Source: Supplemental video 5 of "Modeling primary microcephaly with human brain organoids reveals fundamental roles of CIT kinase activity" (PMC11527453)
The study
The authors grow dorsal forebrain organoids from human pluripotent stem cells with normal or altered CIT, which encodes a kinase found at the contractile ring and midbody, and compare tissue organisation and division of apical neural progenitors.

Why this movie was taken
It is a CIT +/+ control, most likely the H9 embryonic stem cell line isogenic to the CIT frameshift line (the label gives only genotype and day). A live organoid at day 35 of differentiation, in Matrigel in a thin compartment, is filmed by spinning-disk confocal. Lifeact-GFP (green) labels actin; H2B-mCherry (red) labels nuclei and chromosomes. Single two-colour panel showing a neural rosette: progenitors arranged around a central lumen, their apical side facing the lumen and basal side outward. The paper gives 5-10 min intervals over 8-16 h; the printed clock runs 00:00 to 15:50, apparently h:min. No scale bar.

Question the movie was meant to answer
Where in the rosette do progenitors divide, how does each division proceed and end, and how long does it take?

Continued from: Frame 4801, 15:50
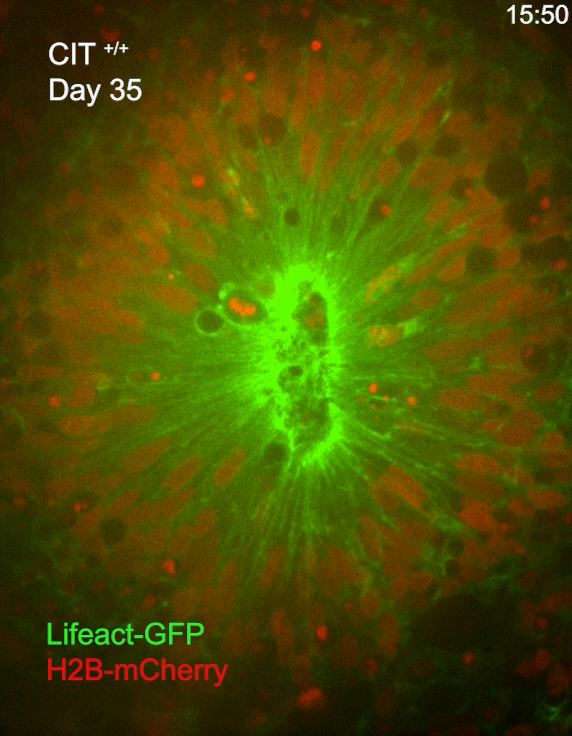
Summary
Progenitors in this rosette bring their nuclei to an actin-rich apical surface, divide there and send the nuclei back basally. At 00:00 one cell is in telophase beside the lumen, already pinched into two lobes. By 00:20 a continuous Lifeact line separates its daughters, and by 00:50 their decondensing nuclei have retreated by more than a nuclear length. They then separate unevenly within the nuclear layer by 02:40. The marked progenitor approaches the lumen around 04:00, probably reaches metaphase by 04:40, segregates at 05:10 and is two Lifeact-bounded cells by 05:20. Two more divisions are resolved late: one opposite the first tip cell segregates around 12:50–13:00, and one at the other end of the lumen segregates at 13:10–13:20, with a Lifeact boundary by 13:30. Other returning nuclei (05:50, 08:40–09:30, 12:40) suggest mitotic exit with the sister out of plane. A final tip cell still holds a chromosome bar at 15:50, nearly three hours after rounding. Fragmented H2B indicates increasing cell death after about 12:00. The rosette stays radially organised, although its lumen narrows, its apical Lifeact zone broadens and round dark spaces become prominent.

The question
The movie answers much of this. Location is clearest: every recognisable mitosis lies beside the lumen (00:00, 05:10, 10:10, 13:00, 13:20, 15:50), although one plane could miss basal divisions. The four resolved segregations place daughters side by side along the surface, consistent with near-vertical cleavage. Furrowing is visible: where segregation itself was filmed, a Lifeact boundary followed within 10 to 20 minutes (05:10–05:20, 13:10–13:30). First condensed view or arrival to segregation took about 70 minutes (marked cell), 80 to 90 minutes (13:10 division) and about two hours (12:50–13:00 division); in other 5-week organoids progenitors divided 20 minutes to 2 hours after reaching the lumen [PMC5290330]. Only the last cell clearly exceeds that. Separate nuclei and cell bodies argue against early cytokinesis failure, except that the nuclei of the 12:50–13:00 division later touch and cannot be told apart. No midbody or abscission is resolved, so complete division time remains unknown.

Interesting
1. The lumen narrows, by about a third at mid-length, and its thin Lifeact ring becomes a broad, bright zone (compare 00:00, 10:10 and 15:50). Progenitors may be constricting apically, or the lumen may be losing fluid. Confidence is moderate for the change but low for the cause, since Lifeact signal rises about 40% across the tissue and focal drift could contribute. Volumetric imaging with ZO-1 and myosin reporters, with and without blebbistatin, would test this.

2. Lifeact concentrates on the basal side of some nuclei that reach the apical zone (10:40–10:50, 15:40–15:50). Actomyosin drives apical nuclear migration in zebrafish retina [PMC2791877] and may do so here, but dying cells and neighbouring processes look similar. Confidence is low to moderate. A cell-cycle reporter, a caspase reporter and local myosin inhibition would separate these options.

3. The last tip mitosis is prolonged while H2B fragments and vacuole-like spaces become more common (12:10–15:50), yet a neighbour finishes in about 80 to 90 minutes in the same period. Accumulated light or confinement stress may delay some mitoses and trigger death; strong illumination prolongs mitosis in cultured human cells [PMC10620154]. Confidence is low to moderate for the association and low for causation. Varying light dose, comparing unimaged organoids, and staining for cleaved caspase-3, p53 and DNA damage would test it.

